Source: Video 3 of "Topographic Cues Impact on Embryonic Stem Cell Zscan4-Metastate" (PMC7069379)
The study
The authors culture mouse embryonic stem cells on gelatin-coated PDMS (silicone elastomer) that is either flat or carries parallel nanoscale ridges and grooves, about 350 nm wide (ps-350) or about 700 nm wide (ps-700). They study how the cells organise and whether they express Zscan4, a marker of a transient state of high potency. The medium contains 1.5 µM retinoic acid.

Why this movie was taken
It belongs to a time-lapse set comparing the substrates. It shows one of the two nanograted surfaces, probably ps-700 judging by file order; the caption does not say which. The cells are the ES Zscan_Em transgenic line, in which Emerald green fluorescent protein reports Zscan4 expression. Green fluorescence is overlaid on the grayscale transmitted-light image, in a single panel. Widefield, 10x objective, one frame every 30 min; recording was described as starting 1 h after seeding and lasting 72 h, but this file has 130 frames and no printed clock. The scale bar is probably 100 µm, as in the matching figure.

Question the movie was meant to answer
How do the arrangement of the cells and the green Zscan4 reporter signal behave over time on this surface?

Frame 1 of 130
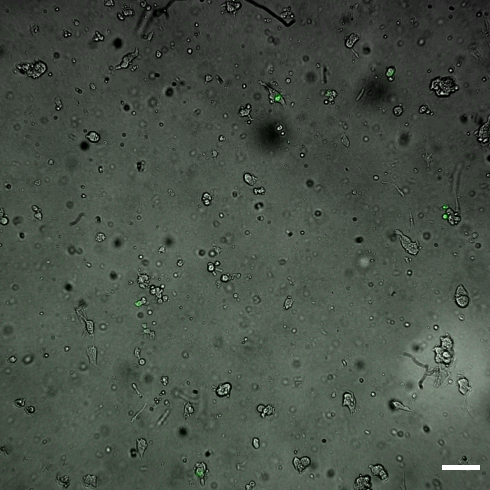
Mouse embryonic stem cells are settling on a gelatin-coated silicone surface whose ridges are too fine to resolve here. Such cells normally grip gelatin and adsorbed matrix proteins through integrins and each other through E-cadherin. When cell-cell adhesion and cortical tension win, they round up into compact, domed colonies; when substrate adhesion wins, they flatten and spread. Grooves can bias this balance by confining focal adhesions and actin along the ridges. Zscan4 is normally on in only a few percent of ES cells at a time, in bursts linked to telomere maintenance and genome stability, and retinoic acid is known to raise that fraction. The movie asks how colony form and Zscan4 activity develop together on this topography.

At the start, the population is sparse: single cells, pairs and a few small clumps, amid abundant debris, probably partly from cells that did not survive plating. Attachment is already under way, since several cells are flattened, with tapered ends or thin tails, while others remain round. Some elongated cells lie roughly parallel, but too few to establish groove guidance. Emerald marks only a handful of cells or small clusters, so Zscan4 reporter activity is rare; the brightest tiny round bodies could instead be dying, autofluorescent cells.

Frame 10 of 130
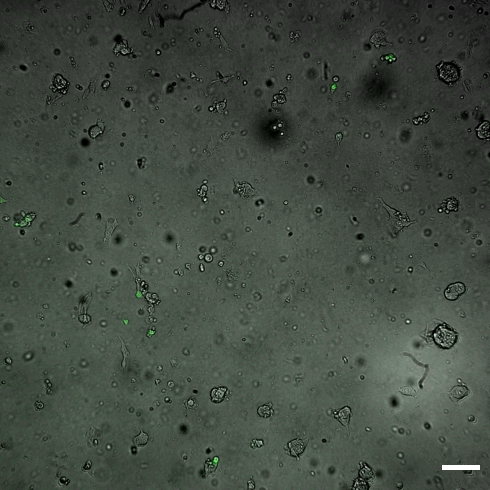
Over these roughly 4.5 h, cell-cell adhesion wins within the clumps while isolated cells keep exploring the substrate. The lobed aggregate at lower right loses its cell outlines and closes into a rounded, sharply bordered colony, mostly within the first two hours; the pair above it smooths into an oval more slowly. This is too quick for growth alone and fits compaction, probably E-cadherin junctions joined to cortical actomyosin tension. A thin, flattened cell or lamella stays beside the aggregate and shifts around its edge, so spreading and compaction coexist.

Single cells repeatedly extend and retract, switching between spindle, multipointed and rounded forms within one or two frames. Their changing axes give no sign yet of steady guidance by the grooves.

Emerald remains rare but changes hands. Cells at the left edge, already weakly positive when first seen, crawl in from frame 4 and reach a non-expressing pair by frame 10, brightening on the way, so this signal arrives by migration before any new expression adds to it. The signal beside a right-hand clump circles its rim, then vanishes between frames 6 and 7; departure or death fits that abruptness better than promoter shut-off.

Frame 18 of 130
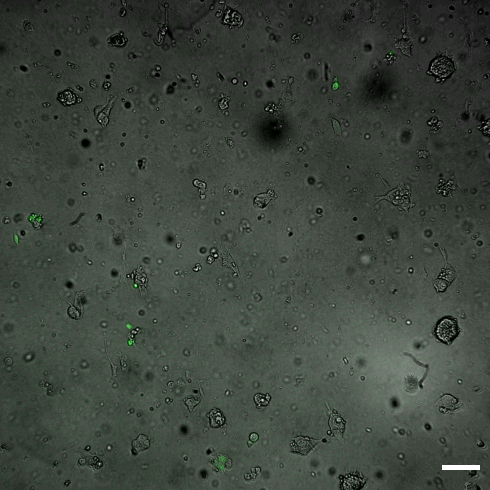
Compaction proves reversible in a small group but holds in a large one. The oval pair notches within about 1.5 h, separates into distinct rounded cells, then flattens and sends a thin process outward; the change is too orderly to look like death. Two or three cells share little junctional area, so integrin-based spreading can probably win once cortical tension drops. The neighbouring large aggregate instead stays rounded and sharply bordered, and the lamella at its flank disappears early, either retracted, absorbed into the colony or departed. So smoothing of the pair, noted earlier, was not a step toward a stable colony.

Elsewhere, small clumps and single cells keep remodelling, and their processes point in several directions, so groove guidance remains unproven.

Emerald stays rare. The cluster at upper right fades, whereas a positive cell group near the bottom spreads and its signal becomes more diffuse, perhaps partly by flattening. A rounded cell close by gradually becomes visible as positive, which suggests reporter switch-on, although arrival or a focus change is possible.

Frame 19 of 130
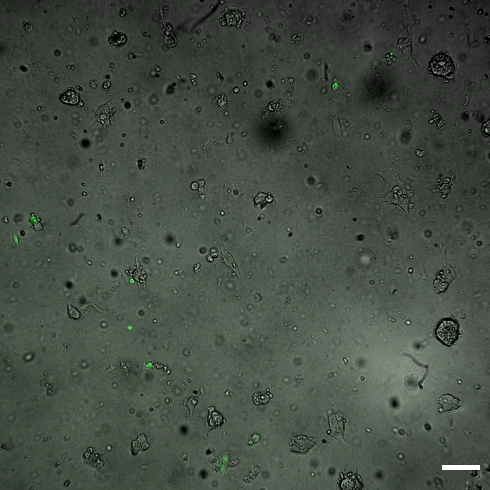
A loosely held clump changes place, taking its Zscan4 reporter signal with it. In the lower left, a chain of small rounded bodies with an Emerald-positive cell at one end shifts by roughly 80-100 µm (if the scale bar is 100 µm) and swings from upright to nearly horizontal. A second positive cell beside it stays put. Such a fast move, with the chain keeping its order, probably means weak integrin anchorage and drifting or rolling. However, a pale flattened margin now beside the positive cell leaves active crawling and towing possible. This supports "moving in" as a real alternative to switch-on when a signal appears in a new place.

Spreading continues elsewhere: the diffuse positive group near the bottom becomes more branched, a nearby compact clump sends out a tail, and a spindle cell becomes three-pointed. The large rounded colonies hold their form. Emerald remains rare, with no clear new switch-on, and protrusions still share no common axis.

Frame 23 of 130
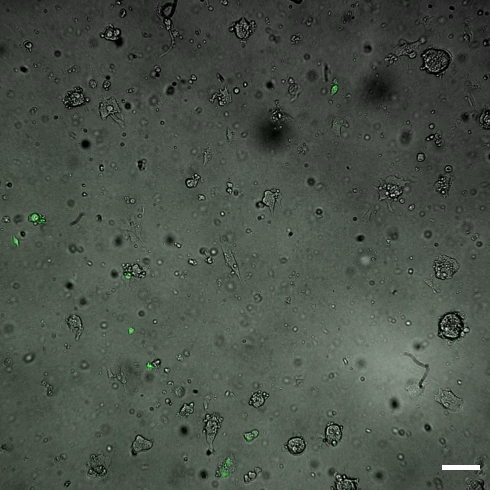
Neighbouring small groups move in opposite directions between spreading and compaction, so a local balance of forces sets their shape rather than a shared signal. Near the bottom, one angular, flattened group rounds up within about an hour and a flat one to its right follows by frame 23, whereas a third group stretches into a spindle with processes at both ends; by frame 23 it has withdrawn the upper process but still tapers below. At roughly 50 µm across, the first is too large for a single cell rounding for mitosis, so cortical and junctional tension probably pulled it in. At the right edge two groups flatten further, while the large colony stays compact.

Zscan4 reporter activity remains rare and occurs in both shapes. The rounded positive cell near the bottom becomes lobed and elongated without losing signal, while the last signal of the fading upper-right cluster disappears by frame 20. A weakly positive spindle cell near it widens without clearly brightening. The chain in the lower left bunches its trailing bodies against the positive cell, which stays put; the bodies remain attached, so that cell seems anchored and the chain swings from it, which makes passive drifting somewhat less likely.

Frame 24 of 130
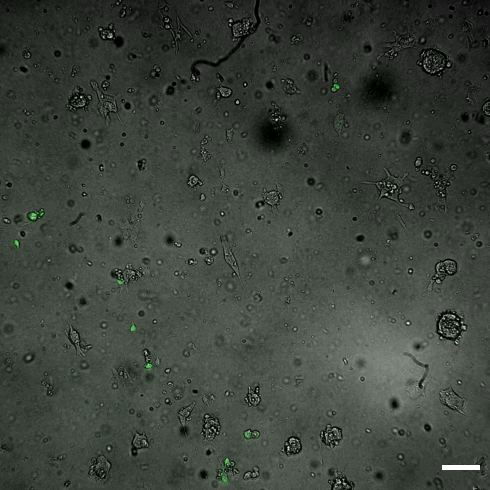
Single groups switch between spread and compact forms within 30 min, so attachment is still easily reversed about half a day after seeding. Beside the right edge, a broad, flat group pulls in to a smaller, domed colony with a tail of small round bodies and a thin process. Such speed probably reflects cortical contraction and loss of peripheral adhesions; the spindle cell previously beside it may have been drawn in. The large colony keeps its size but carries more beads around its rim, either blebs or loosely held cells. Meanwhile a branched group at upper right extends long processes in several directions, again without a groove axis.

Two Zscan4-positive bodies become two-lobed in the same interval. Near the bottom, the lobed positive body resolves into two rounded cells, both positive, and the bright elongated cell at upper right rounds into a positive doublet. Division with inherited Emerald would fit both, but adjoining cells rounding up could look the same. The diffuse signal near the bottom resolves into two spots as its group breaks into rounded bodies, which looks like redistribution rather than new switch-on.

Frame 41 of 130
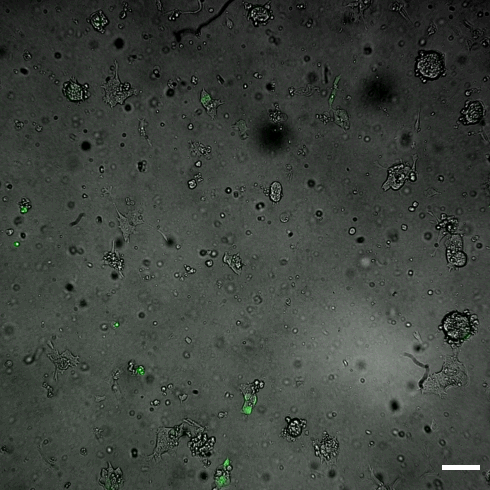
Small groups now grow by joining neighbours, probably alongside division. Near the lower right, two flat cells or groups extend broad lamellae, meet by about frame 36-38 and form one thin sheet that reaches the large colony by frame 41. That colony stays domed, so contact alone does not make the sheet compact; weaker cortical tension or firmer integrin adhesion could keep it flat. Similar contacts form near the bottom.

The bottom Zscan4-positive pair elongates, crawls toward the non-expressing clump above it and joins it by about frame 35, so reporter activity in this mixed group came at least partly by migration. The upper-right positive doublet separates by frame 26 into two cells that part and flatten, and their peak signal falls to about a third over the next 7-8 h; dilution by division, thinning or promoter shut-off could each contribute. Conversely, signal rises steadily in a spreading upper-middle group from about frame 30, better evidence of switch-on. Fainter signal on upper-left colonies may be early expression or autofluorescence. At the left, two positive bodies shrink to small spots, possibly from rounding or death. Protrusions still share no groove axis.

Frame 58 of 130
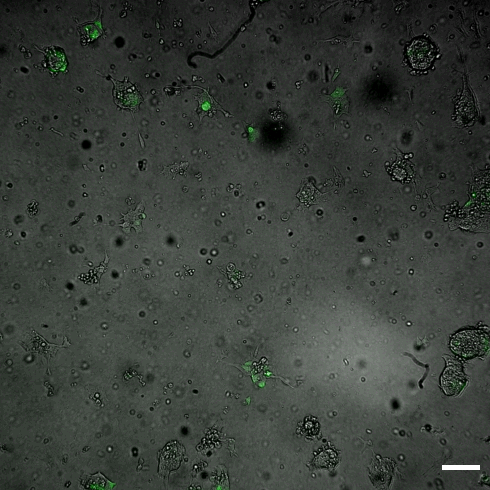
Zscan4 activity now spreads through established groups instead of staying in a few isolated cells. Emerald strengthens progressively in the upper-left colonies, favouring expression over autofluorescence there; one brightens while travelling nearly 100 µm as a compact unit. The spiky group beside them, an upper-middle group and a bottom-left group also brighten. Retinoic acid probably contributes, but growth and Emerald accumulation could too. Fainter speckle in the right-hand colonies is less certain.

Meanwhile, small rounded clumps at left and lower left lose their signal, several around frames 52-55. Because fluorescent proteins usually outlast promoter shut-off, such abrupt loss suggests cell death or detachment.

The flat sheet beside the large colony stays spread for hours, then contracts into a dense oval between frames 52 and 55, so its flatness after contact was only temporary. Conversely, the two-lobed right-hand colony flattens and joins a broad sheet. The mixed positive group rounds, then extends opposing processes; groove alignment remains unproven.

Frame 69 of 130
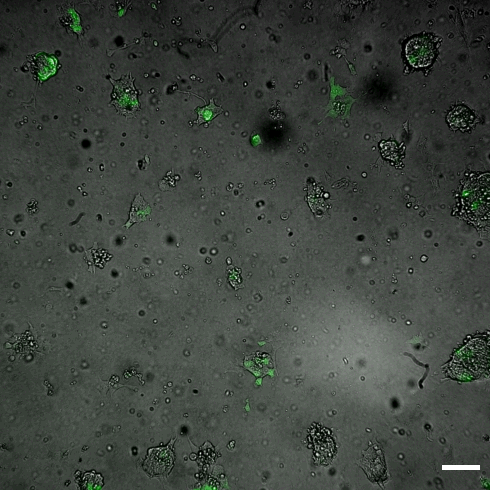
Established colonies now grow by fusing, much as cohesive droplets merge. The large right-hand colony and the dense oval beside it touch at first, lose the notch between them mostly around frames 63-65, and become one broad mass; two clumps near the bottom also combine. E-cadherin contacts probably zip the surfaces together while cortical tension smooths the outline. Nearby, a tapered upper-right colony retracts and rounds by frame 65, and the broad sheet at the right edge draws into a domed colony, so its spreading was also temporary.

Zscan4 reporter activity stays patchy within groups. Emerald strengthens in the upper-left colonies and the spreading upper-middle group, but in a flat mid-left group it marks mainly one flank, suggesting cell-by-cell activation or local expansion of a positive lineage. In the mixed group, positive cells lie mostly at the rim, with others nearby. A flat cell left of the fused colony, in place and non-expressing at the start of this interval, gains weak signal between about frames 58 and 65; it does not arrive positive, and it spreads as it brightens, so this is good evidence of single-cell switch-on. Shapes still reveal no common groove axis.

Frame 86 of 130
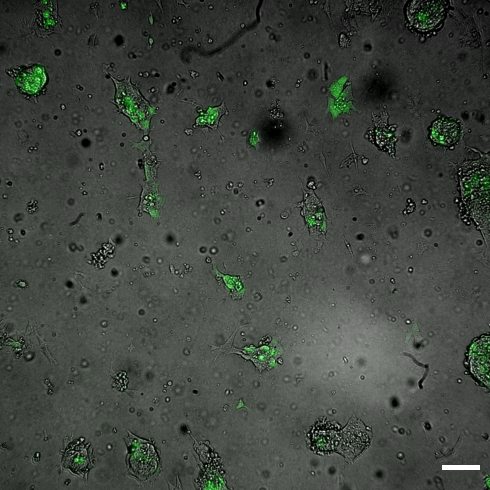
Neighbouring groups now connect through active spreading, while Zscan4 activity reaches groups that had little or none. At mid-left, a small rounded clump flattens by frame 72, extends toward the spiky colony above, meets the flat group below by about frame 78 and bridges both by frame 83. Protrusive lamellae probably make first contact and E-cadherin then holds it. Weak Emerald appears in this bridge from about frame 80, by switch-on or by positive cells crawling in from below.

Stronger evidence of switch-on comes from the rounded upper-right colony, which brightens while staying separate, from almost no positive area to about 1,600 µm², and from the central elongated group, positive at its lower end. The upper-middle group brightens too, so expression or Emerald accumulation is rising on both flat and domed forms.

Two bottom colonies meet but keep a notch, an early stage of possible fusion. The fused right-hand colony rounds as it moves partly out of view, whereas the one above flattens into angular corners. The bridged chain runs vertically, but other processes run obliquely, leaving groove guidance unproven.

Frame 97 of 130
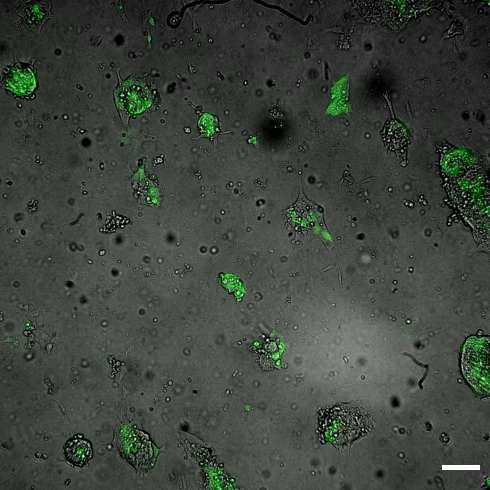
Contacts now have two fates: thin bridges break, while broad contacts between colonies become fusions. At mid-left, the spiky colony retracts and rounds by about frame 90, parting from the group below, which also shortens; a very flat, weakly Emerald-positive cell stays stranded between them. Contraction probably overcame a narrow junction, so the E-cadherin hold suggested earlier was not durable. The two bottom colonies instead lose their notch by about frame 90 and become one mass.

The brightening upper-right colony moves into its large neighbour around frames 90-91 and fuses, remaining a bright domain at one end. Fusion thus adds a positive region without requiring new switch-on, and little mixing is visible yet.

Emerald-positive cells can also spread: one projects as a pointed process from the central elongated group, whereas the tapered positive group below stays extended until frame 95, then rounds. Zscan4 reporter activity therefore still does not dictate shape, and processes share no clear groove axis.

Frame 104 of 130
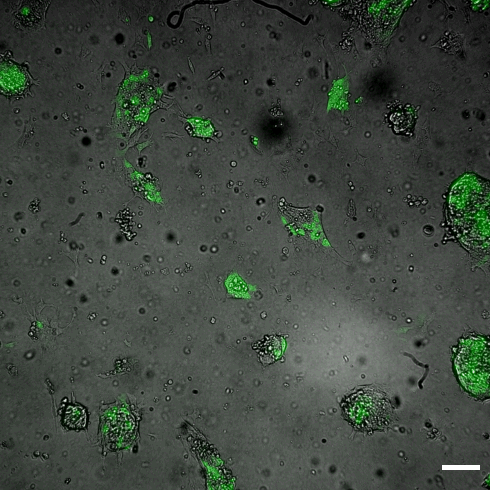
Spreading and rounding still reverse each other in established, Zscan4-positive groups. The rounded spiky colony spreads again into a broad sheet, and thin cells, some weakly positive, reconnect it with the elongating group below from about frame 99; the separation seen earlier was therefore temporary. Flattening pulls its Emerald signal into separate patches, so patchiness here is partly redistribution. In the central group, the positive tip withdraws by frame 98, then the group widens by frame 104 with its positive cells along one margin. The tapered upper-right colony does the opposite, losing its long process between frames 103 and 104, probably by adhesion release and actomyosin contraction.

The fused right-hand colony shortens and rounds, yet its bright domain stays at one end: tissue-level smoothing outpaces cell mixing. The bottom fused colony shifts roughly 70 µm while staying compact, so cohesion does not prevent collective movement. Its positive patch, on one flank, widens toward the middle over the same hours without any positive neighbour joining, probably new expression or accumulating Emerald. A large positive colony also spreads in at the top edge, adding signal by arrival.

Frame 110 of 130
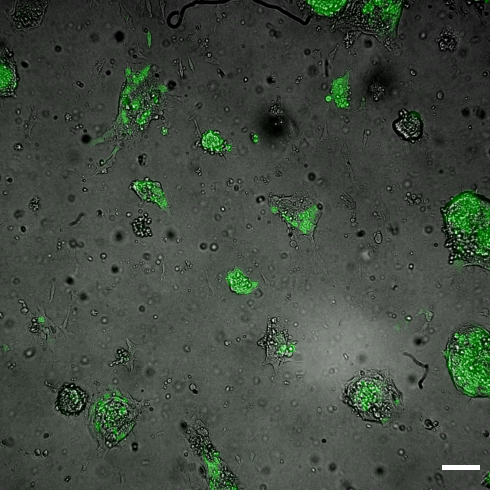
Adhesion and contraction keep redistributing Zscan4-positive cells while some colonies gain signal. In the central group, the long process withdraws by frame 106 and the positive cells, previously strung along the margin, draw into one patch at a corner; thin new processes then extend below. Local contraction probably gathers them, with a modest increase in positive area as well. In the bottom fused colony, now at lower right, Emerald spreads from one flank across the middle, nearly doubling in area while the colony grows little, which favours new expression.

The connection at mid-left fails again: the lower group contracts into a compact positive body, while the spiky sheet sends thin cells, some weakly positive, obliquely away. The upper-middle positive group rounds, whereas the mixed group spreads as its positive crescent becomes rounded cells, by rounding or division.

A weakly positive flat cell left of the lower right-edge colony briefly rounds and brightens around frame 106, then flattens and dims by frame 108. This reversal fits a change in cell thickness better than a promoter pulse, so brightness alone is a poor measure of Zscan4 activity. At upper right, the flat positive sheet starts to round up and bleb.

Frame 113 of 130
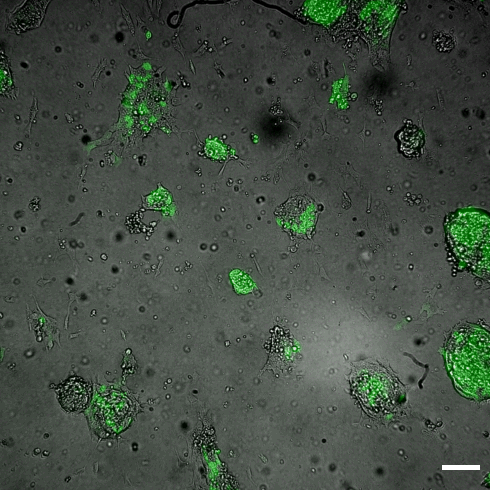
Colony contact and contraction keep reorganising the groups, while Zscan4 reporter activity changes little in pattern but keeps creeping up in some colonies. At lower left, a compact, almost non-expressing colony closes the gap to its Emerald-positive neighbour by about frame 111 and stays pressed against it, but a notch and sharp border remain. This is a first junction, probably through E-cadherin, with no visible mixing or spread of signal. At mid-left, the positive body rounds and shifts toward a beaded, non-expressing clump, which curves to meet it by frame 113.

The central group pulls in its corners and becomes rounded by frame 113, yet its positive cells stay along the same side. The upper right-edge colony withdraws its thin skirt by frame 111, apparently drawing a positive marginal cell into its rim. Conversely, the rounded upper-middle group extends fine processes, and the large, striped positive colony at the top edge sends a tapered sheet down toward the flat positive sheet at upper right, which is rounding into separate bodies. The weak flat cell becomes multipointed and fainter, consistent with thinning.

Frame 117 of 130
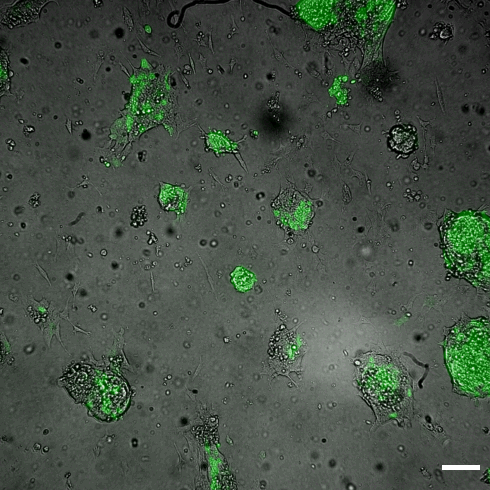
The lower-left contact advances toward fusion, whereas the new mid-left contact fails, so the stronger junction probably depends on how well both partners cohere. At lower left, the weakly expressing colony and its Emerald-positive neighbour broaden their shared face, the notch becomes shallower, and a small clump above is drawn against them; the signal still stays on one side. At mid-left, the beaded clump stretches, breaks into pieces by frame 115 and parts from the positive body by frame 116, which rounds up farther away. The meeting described earlier was therefore transient; the clump probably holds loosely adherent or dying cells.

Substrate adhesion gains elsewhere: the lower-right colony widens its skirt and a rounded positive cell at its rim flattens, while the large top-edge colony sends its tapered, partly positive sheet farther down. Beside that sheet, the flat positive group at upper right breaks into a cluster of rounded, still bright bodies, probably by detachment or death. In the spiky colony, positive cells gather into a band along one margin; contraction can explain the band, but positive area also rises there and in the lower-right colony, so expression or accumulation continues.

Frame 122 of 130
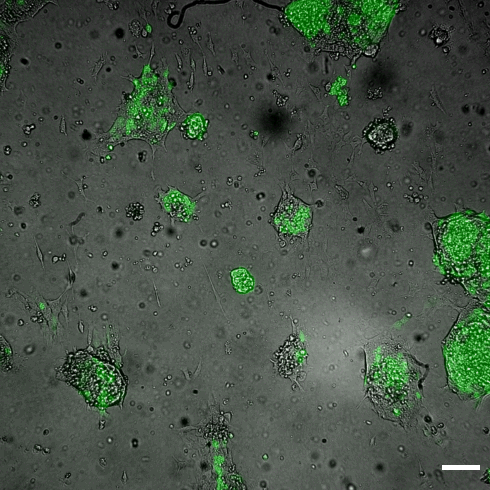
Compact groups are closing on their neighbours by both rounding and spreading. The upper-middle Emerald-positive group withdraws its fine processes by frame 118, then travels roughly 60 µm toward the spiky colony while staying rounded. That colony broadens into a sheet and meets it, or nearly does, by frame 122. Thin processes probably pull or guide the group across, bringing in positive cells without new switch-on.

At lower left, fusion advances: the notch disappears by about frame 120 and one oval outline forms, probably smoothed by cortical tension. Signal still lies mostly on the formerly positive side, though its border is less distinct. The two right-edge colonies also nearly close their gap, with thin, non-expressing lamellae spanning it by frame 122.

The top-edge colony's tapered sheet proves temporary, retracting abruptly between frames 119 and 120, whereas the central group regains corners and the lower-right skirt keeps spreading. In the lower-right colony the positive area grows by more than a third while total colony area hardly changes, so expression or Emerald accumulation continues there without fusion. Colonies still share no clear groove axis.

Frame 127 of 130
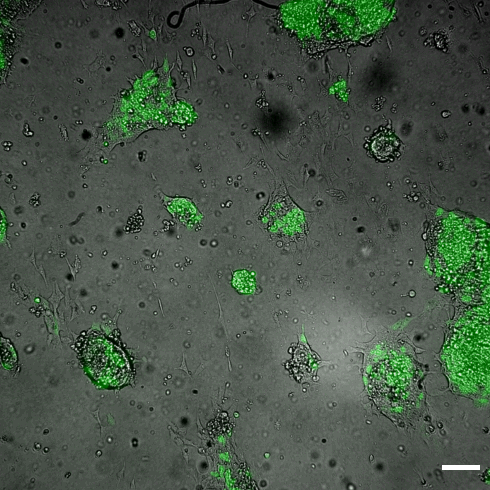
Fusion now completes the approach of the upper-middle Zscan4-positive group. A narrow bridge joins it to the spiky colony by frame 123, then shortens and widens until the group is a broadly attached lobe by frame 125. This supports the idea that processes pull it in, with E-cadherin junctions probably broadening the contact. The spiky colony's lower processes withdraw into a smooth, inward-curving edge, as expected if actomyosin tension spans its remaining anchors.

The largest contact forms at the right edge: the two strongly positive colonies meet across their bridging lamellae around frames 123-124 and press together, still notched, by frame 127. The lower-left fused colony loses much of its fringe and becomes a smoother oval while shifting toward the right, its signal still uneven. The central group does the reverse, extending upward as its positive cells partly separate. A positive group enters at the left edge, adding signal by arrival, whereas signal in the lower-right colony keeps spreading within its own borders.

Many isolated spindle cells lie roughly parallel, near vertical, though others are oblique or branched; this fits contact guidance without proving it. Colonies, dominated by cell-cell cohesion, do not follow that axis clearly.

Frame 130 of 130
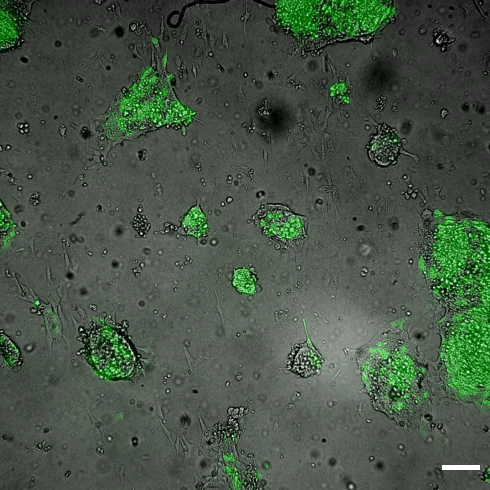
Fusion reaches its smoothing phase: the Zscan4-positive lobe that joined the spiky colony loses its rounded outline, and by frame 130 it forms a pointed corner of one triangular sheet. Junctional tension probably erases the old boundary while adhesions at the corners resist it. The newer contact between the two right-edge colonies remains notched, with thin cells still spanning the notch.

The central group's upward extension proves temporary. It withdraws mostly between frames 127 and 129, leaving an oval with a non-expressing upper rim and positive cells still concentrated below. The mid-left positive body also shortens and reorients within an hour, keeping its signal, while the lower-left fused colony carries weakly positive processes on its upper side. The mixed group rounds as its positive process lengthens upward.

Among isolated cells, the longest spindle keeps its near-vertical axis while others change shape or disappear, so contact guidance remains plausible but unproven. The movie thus ends with large, strongly reporter-positive colonies beside weak ones. Emerald rose mainly within established groups, with fusion and migration redistributing it, in spread and compact forms alike.

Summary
Colony form here follows a contest between E-cadherin adhesion with cortical tension, which probably rounds groups, and integrin adhesion, which spreads them. Times assume 30 min per frame from the file's start. At 0 h, single cells and small clumps were attaching, with rare Emerald. By 11 h some clumps had compacted into domes, but small groups switched between spread and round within 30-60 min. From about 18 h groups grew by meeting neighbours, and probably by division. Zscan4 reporter signal strengthened within established colonies from about 20-28 h, while several small positive clumps lost signal around 26-27 h, perhaps by death or detachment. From 31 h colonies fused: the right-hand pair at 31-32 h, the bottom pair by 44.5 h, the lower-left pair by 59.5 h and the upper-middle group with the spiky colony by 62 h; the two right-edge colonies met at about 61 h but stayed notched. By 64.5 h large, often strongly positive colonies, both domed and spread, stood among small groups and thin, mostly reporter-negative cells.

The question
The movie answers partly. Cells that begin scattered gather into colonies that repeatedly spread, round and fuse, and Emerald goes from rare spots (frames 1-23) to patchy activity in most sizeable groups (frame 86) and strong signal in the largest (frames 113-130). Two colonies give the best evidence for expression rising in place. The upper-right colony brightened before it fused (frames 69-86). In the bottom fused colony the positive area grew about twelvefold from frame 97 to 130 while the colony grew about 1.6-fold, with no positive partner joining; proliferation of positive cells alone would hardly be that fast. Fusion and migration also move positive cells around, and one flat positive group at upper right shrank into rounded bodies. Colonies show no clear groove axis; many isolated spindles look near-vertical late, but some are oblique.

The other two movies of the set, whose surfaces are also unlabelled, show a similar late rise in Emerald, so nothing here ties the rise to topography. Retinoic acid is a sufficient candidate: in this reporter line it raised the positive fraction from about 5% to about 14% at 72 h (PMC4740454). Form differs more. In the first movie, probably the flat surface, late colonies merge into broad, flat sheets linked by thin cells, whereas here and in the second movie they stay separate, with sharper borders. That fits grooves favouring compactness, but each surface is represented by one field.

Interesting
First, fused colonies keep positive domains for hours: the bright part of the right-hand colony stayed at one end from joining at about 44.5 h until about 53 h, before signal covered most of the visible colony by 60 h. Cells may mix slowly although the surface rounds quickly, with the later spread due to mixing, rotation or new expression. I am fairly confident of the retention, less of the cause. Fusing differently labelled colonies and tracking nuclei, with E-cadherin or myosin perturbed, would test it.

Second, reporter activity looks sustained at colony level rather than as brief bursts, although a bright positive doublet at upper right lost about two thirds of its peak signal between frames 26 and 41. Asynchronous bursts, inherited stable Emerald, retinoic acid induction or simply thicker colonies could explain the sustained signal; I am unsure which. A destabilised reporter with a constitutive reference, confocal tracking and Zscan4 RNA staining would separate these.

Third, thin, spread, mostly reporter-negative cells become common late, many near-vertical. They may be cells differentiating under retinoic acid and guided by ridges, or other cell types carried over. Similar thin cells appear in the other movies, so the grooves are not needed to produce them. Confidence is moderate for their shape, low for identity and alignment. Oct4 and lineage-marker staining, rotated gratings and measured orientation on flat controls would test these ideas.

